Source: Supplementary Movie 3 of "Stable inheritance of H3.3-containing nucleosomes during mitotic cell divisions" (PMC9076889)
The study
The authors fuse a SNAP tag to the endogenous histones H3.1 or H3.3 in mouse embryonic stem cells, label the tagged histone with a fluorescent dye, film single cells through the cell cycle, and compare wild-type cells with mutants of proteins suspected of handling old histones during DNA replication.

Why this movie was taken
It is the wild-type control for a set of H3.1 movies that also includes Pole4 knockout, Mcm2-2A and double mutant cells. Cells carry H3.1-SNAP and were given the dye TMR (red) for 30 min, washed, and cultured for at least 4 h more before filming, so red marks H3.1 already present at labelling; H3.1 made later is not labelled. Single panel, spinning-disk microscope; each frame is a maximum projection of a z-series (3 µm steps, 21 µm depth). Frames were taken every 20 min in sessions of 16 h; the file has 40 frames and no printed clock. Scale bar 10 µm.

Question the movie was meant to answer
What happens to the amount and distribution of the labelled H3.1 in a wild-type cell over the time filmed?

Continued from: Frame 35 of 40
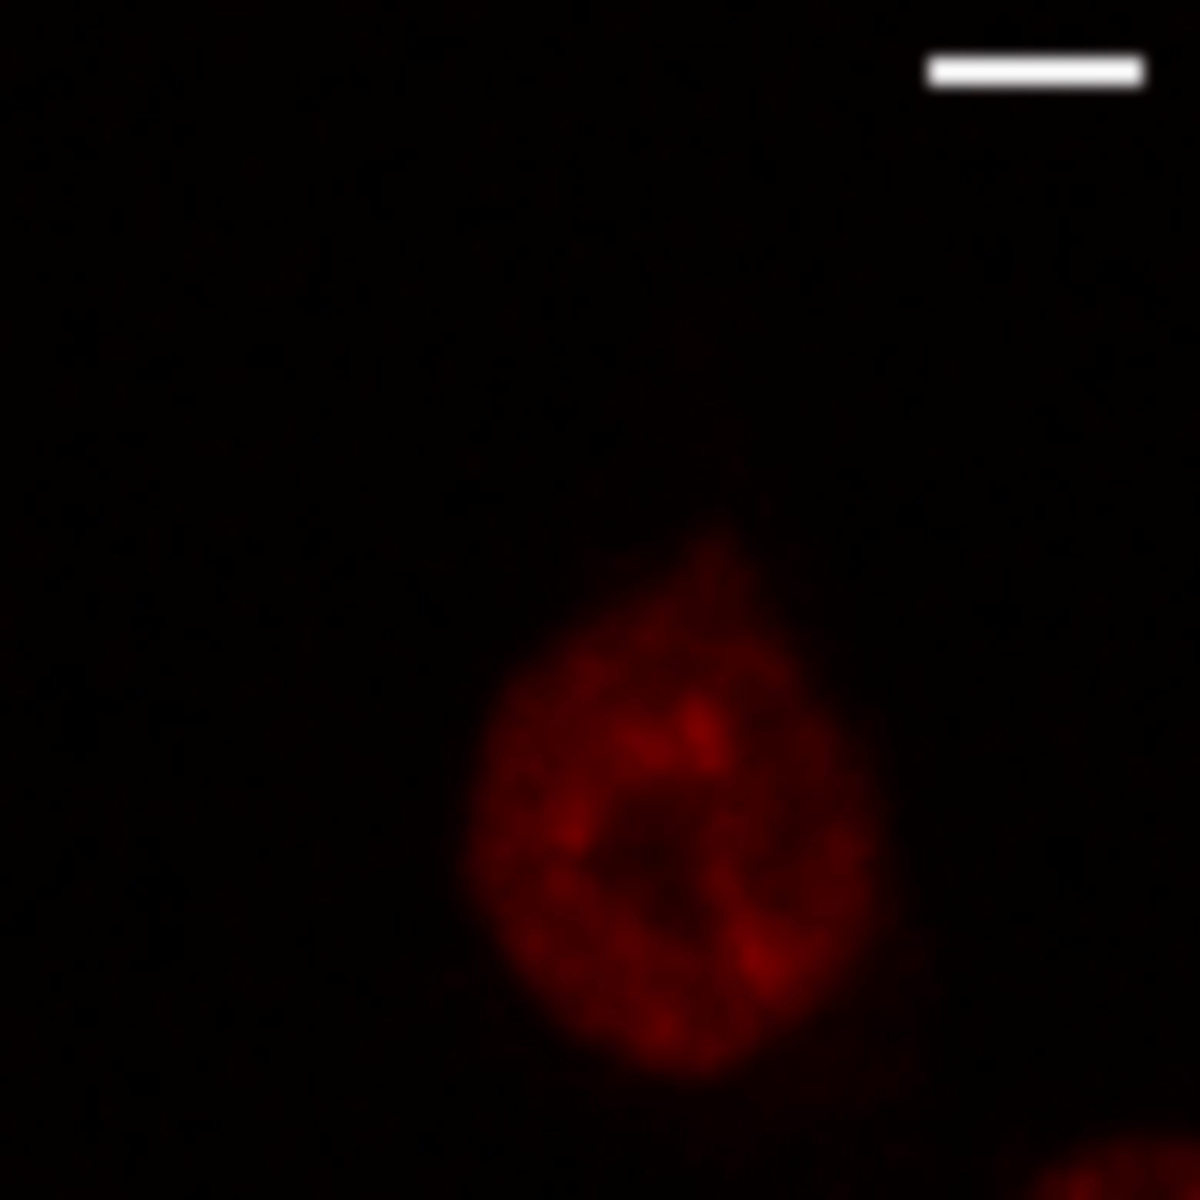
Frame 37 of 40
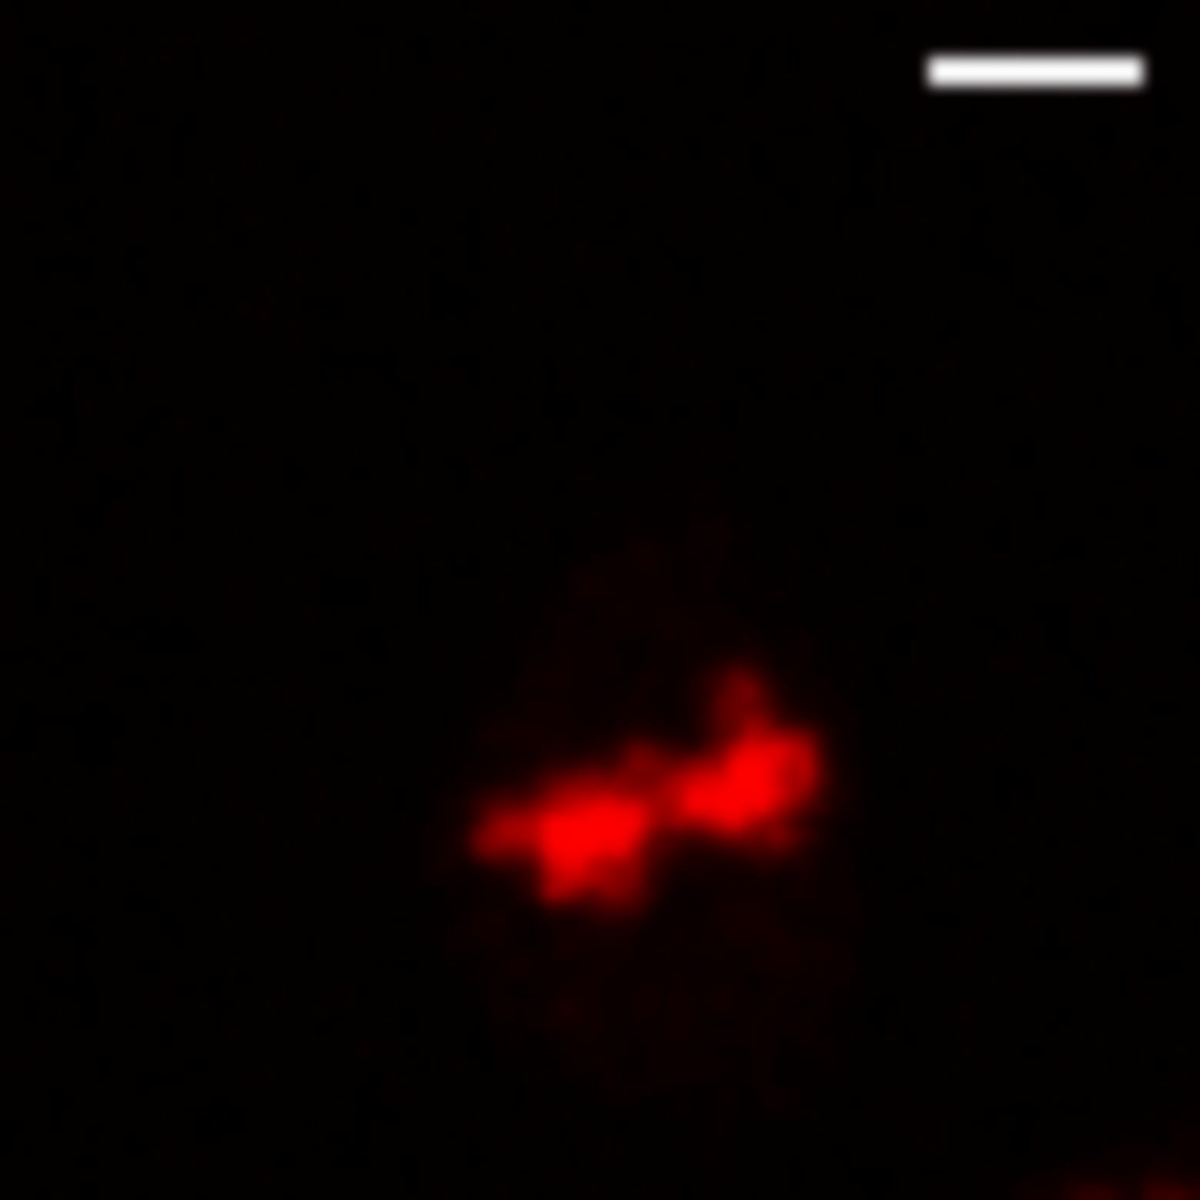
The cell has entered mitosis, and at about 12 h its parental H3.1 is packed into chromosomes forming a ragged plate about 16 µm long, seen nearly edge-on. Twenty minutes earlier one nucleus was still present, its pocket narrower and its chromatin grainier, consistent with late G2 or early prophase. Condensation, loss of the nuclear compartment and chromosome gathering all followed within one 20-minute interval, presumably driven by CDK1, condensins and spindle microtubules.

Projecting chromosomes suggest late prometaphase or early metaphase. The central constriction may reflect an incomplete or tilted ring; anaphase is less likely, because faint cytoplasm extends on both sides of the plate.

The sharp brightening is the old pool being concentrated, since new H3.1 is unlabelled. In the last interphase frame the summed signal was still equal to that of the newborn nucleus. Because this cell was probably born just before the second frame, that span covers its whole S phase, so nearly all the labelled H3.1 stayed in the nucleus through one complete round of replication. The plate itself reads about a quarter low, but it is partly saturated and too thick for one projected plane, so this is no sign of loss at mitosis.

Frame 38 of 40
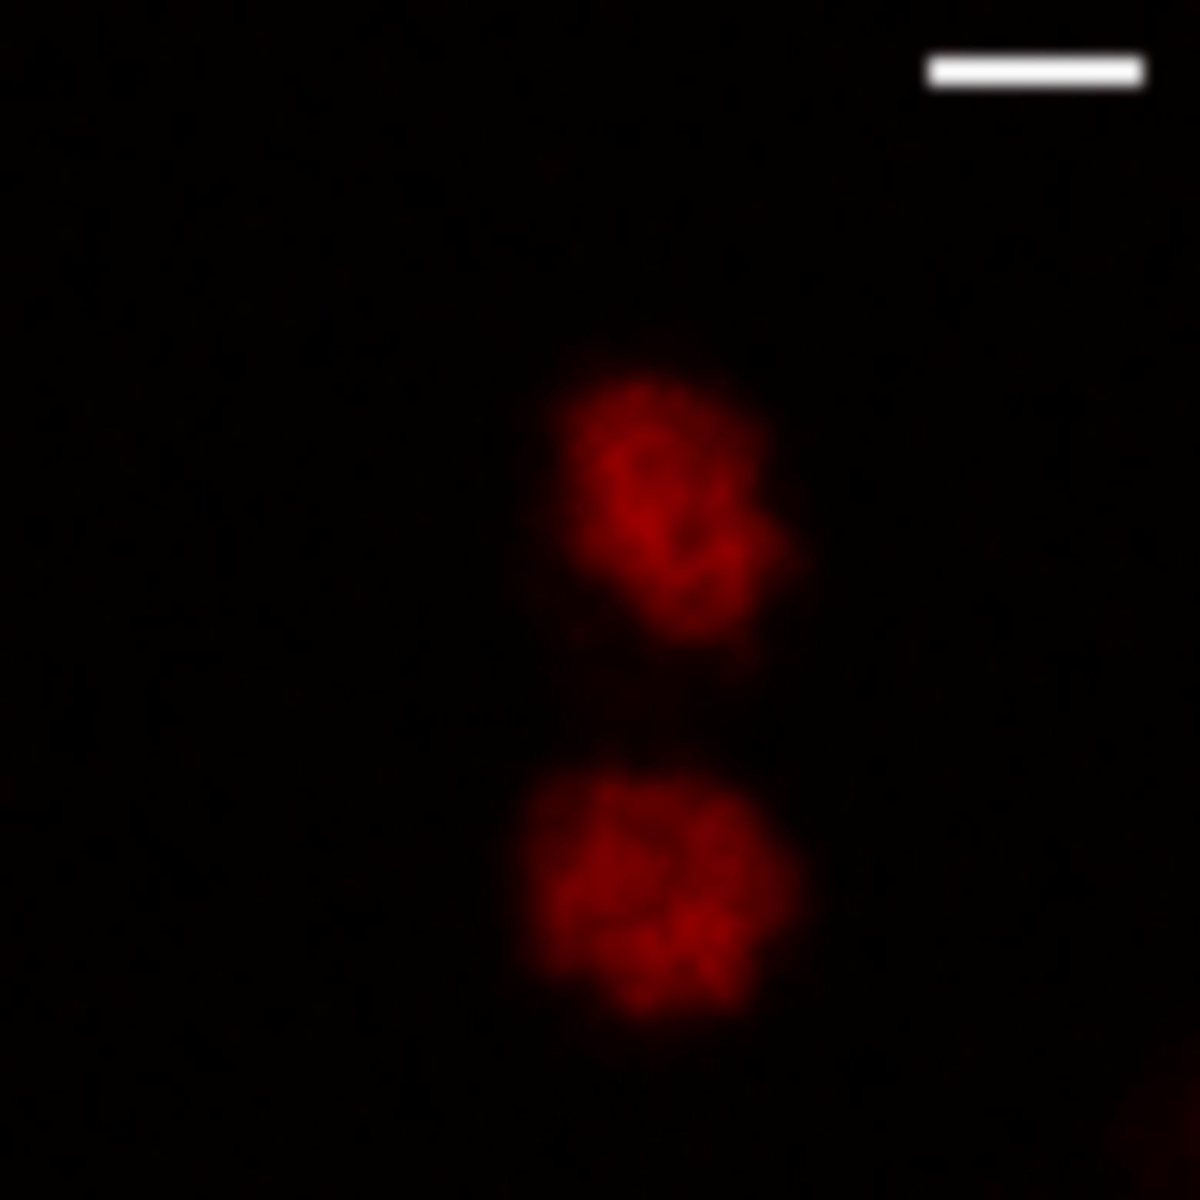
The cell has completed chromosome segregation, and within 20 minutes its single chromosome plate has become two daughter nuclei about 18 µm apart, separated roughly at right angles to the plate. This supports reading the plate as near metaphase. The chromatin is already expanding into grainy nuclei about 11–13 µm across, so the cells are in late telophase or earliest G1; falling CDK1 activity probably drove this and envelope reassembly. Faint cytoplasm still spans the gap but no bright chromatin bridge remains; without a membrane marker cytokinesis cannot be judged.

The daughters share the parental H3.1 almost equally, about 51% to 49% of the summed signal, with the lower nucleus slightly larger. Together they carry the full interphase signal, within about 2%, so the low reading of the plate was optical and no measurable old H3.1 was lost in mitosis. The lower brightness per area than in the plate comes from dividing and decondensing the pool.

This sharing cannot show balanced recycling between leading and lagging strands: each sister chromatid contains stretches copied both ways, so a strand bias would largely average out across a nucleus.

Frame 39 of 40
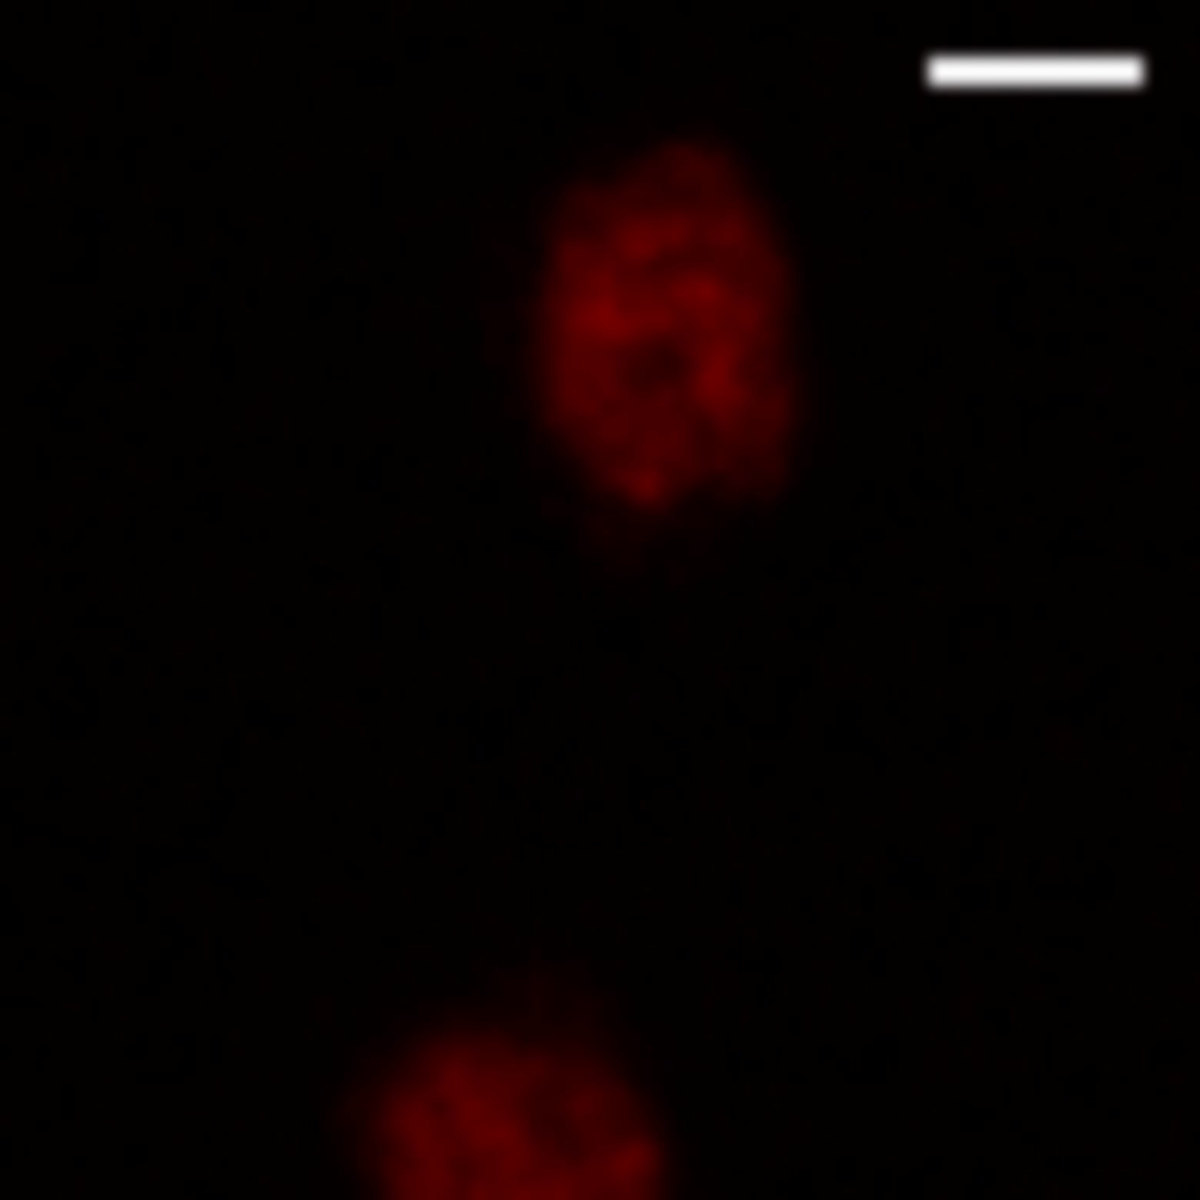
The daughters are moving apart in early G1 while their chromatin continues to decondense. The clear gap between the nuclei grew in 20 minutes from about 6 to about 25 µm, too far for spindle elongation alone, so the daughters are probably crawling apart as they respread after mitosis. Faint cytoplasmic haze trails on each nucleus's inner side, with none detectable between them. This makes largely completed cytokinesis likely, although a thin midbody bridge would go unseen.

The fully visible daughter nucleus lengthened from about 13 to 17 µm and became a smoother oval, consistent with nuclear import and chromatin expansion. A dark pocket rimmed by parental H3.1 is clearer inside it, probably a re-forming nucleolus.

Labelled H3.1 is dimmer per unit area in both daughters. In the fully visible one the projected area rose by about half while the summed signal did not fall (about 5% higher, within what projection geometry allows), so its inherited pool is simply spreading out. The second nucleus now runs out of the field, so the two totals cannot be compared in this frame.

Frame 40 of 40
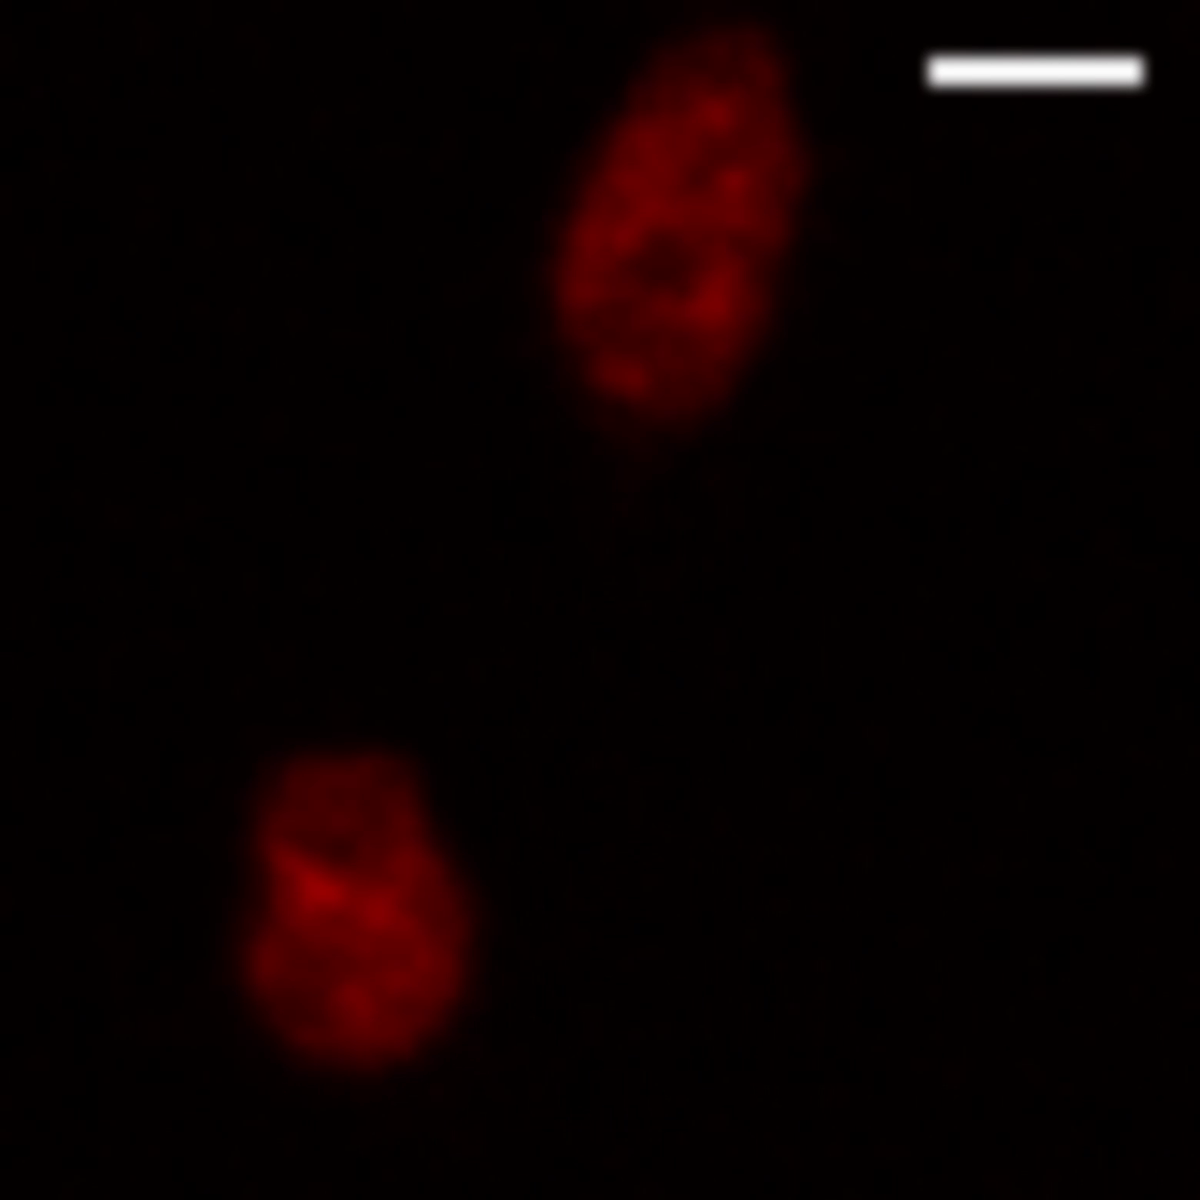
The daughters remain in early G1 and are now migrating independently. The lower nucleus travelled about 14 µm sideways and back toward its sister's level, while the upper one moved about 4–5 µm onward, so the gap narrowed from about 25 to about 19 µm. Shared stage drift cannot explain such unequal steps; actin-driven crawling is likely, assuming the lower nucleus is the same daughter.

The upper nucleus became longer and more tapered, about 18 µm, but kept its dark pocket and the H3.1 foci around it, so its G1 heterochromatin layout is already fairly stable. The lower nucleus is narrowed at one end, where a bright H3.1 band borders a second pocket; this may be perinucleolar heterochromatin or an envelope fold.

Both nuclei are fully visible again and share the labelled pool about 53% to 47%, the more compact lower one reading slightly lower. Together they hold the same summed signal as the mother nucleus did through interphase, to within about 1%. Within the limits of a maximum projection, this wild-type cell has kept its parental H3.1 through replication and division and split it nearly equally.

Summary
In this mouse embryonic stem cell, TMR marks a closed pool of old H3.1 that can be retained, lost or shared, but not replenished. The first frame shows a compact, very bright body beside a second one, so the cell had probably just left mitosis; one whole cycle of about 12 h, including all of S phase, was therefore filmed, although nothing marked S phase. From 20 min to about 11 h 40 min the cell stayed in interphase or, at the end, perhaps earliest prophase. Its nucleus widened from 14 to nearly 20 µm by 7 h 40 min and its projected area more than doubled by about 11 h, while it rotated, slid and deformed. Labelled H3.1 dimmed per unit area in proportion, and the summed signal stayed constant. Bright foci, probably heterochromatin, persisted around a probable nucleolus. By 12 h the old H3.1 was packed into mitotic chromosomes near metaphase. By 12 h 20 min two daughter nuclei carried about 51% and 49% of it. At 13 h both were in early G1, moving independently, with dark pockets and H3.1 foci visible again.

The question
Largely yes. The labelled H3.1 stays in the nucleus at constant amount and is divided nearly equally. The summed signal varied by about 1% (standard deviation) over frames 2–36 with no trend (last five frames 1% below the first five), and the daughters together hold 102% of it at frame 38 and 100% at frame 40. The interphase dimming is spreading of the same pool, not bleaching or loss. The plate in frame 37 reads about a quarter low, from saturation and projection, and the signal returns in the daughters. The same measure can see a loss: over comparable interphase spans it is flat in the other wild-type H3.1 cell (Supplementary Movie 1, +1%) but falls by about 6% in the Pole4 knockout cell, 11% in the Mcm2-2A cell and 11% in the double mutant cell (Movies 4–6). For the double mutant this agrees with other work, in which disabling both pathways released parental histones to the soluble pool; for Mcm2-2A alone that work describes no such loss [PMC11837984]. These are single cells measured in maximum projections, so small losses and differences between genotypes are not proven here, and strand-specific recycling cannot be seen.

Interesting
1. The interphase nucleus turned about 30° and then 40° (frames 25–35), carrying its corner and foci. Microtubule motors pulling on the envelope are a likely cause. I am fairly confident of the rotation, not of the cause. Imaging microtubules and envelope while inhibiting dynein or disrupting LINC complexes would test it.

2. Two H3.1 foci across the nucleolar pocket separated from about 7 to 11 µm (frames 24–35). This could be nuclear stretching, tilt, or movement of heterochromatin before mitosis; I favour geometry, with low confidence. Fine z-stacks with pericentromere, nucleolar and PCNA markers would separate these and time them against S phase. A DNA dye would show whether the foci are enriched in old H3.1 or simply DNA-dense.

3. The gap between daughter nuclei grew from about 6 to about 25 µm in 20 minutes, then they moved unequally (frames 38–40). This suggests early, independent crawling. The separation is clear; the crawling is inferred. Membrane and actin markers, a midbody reporter and actin inhibition added after division would test it.

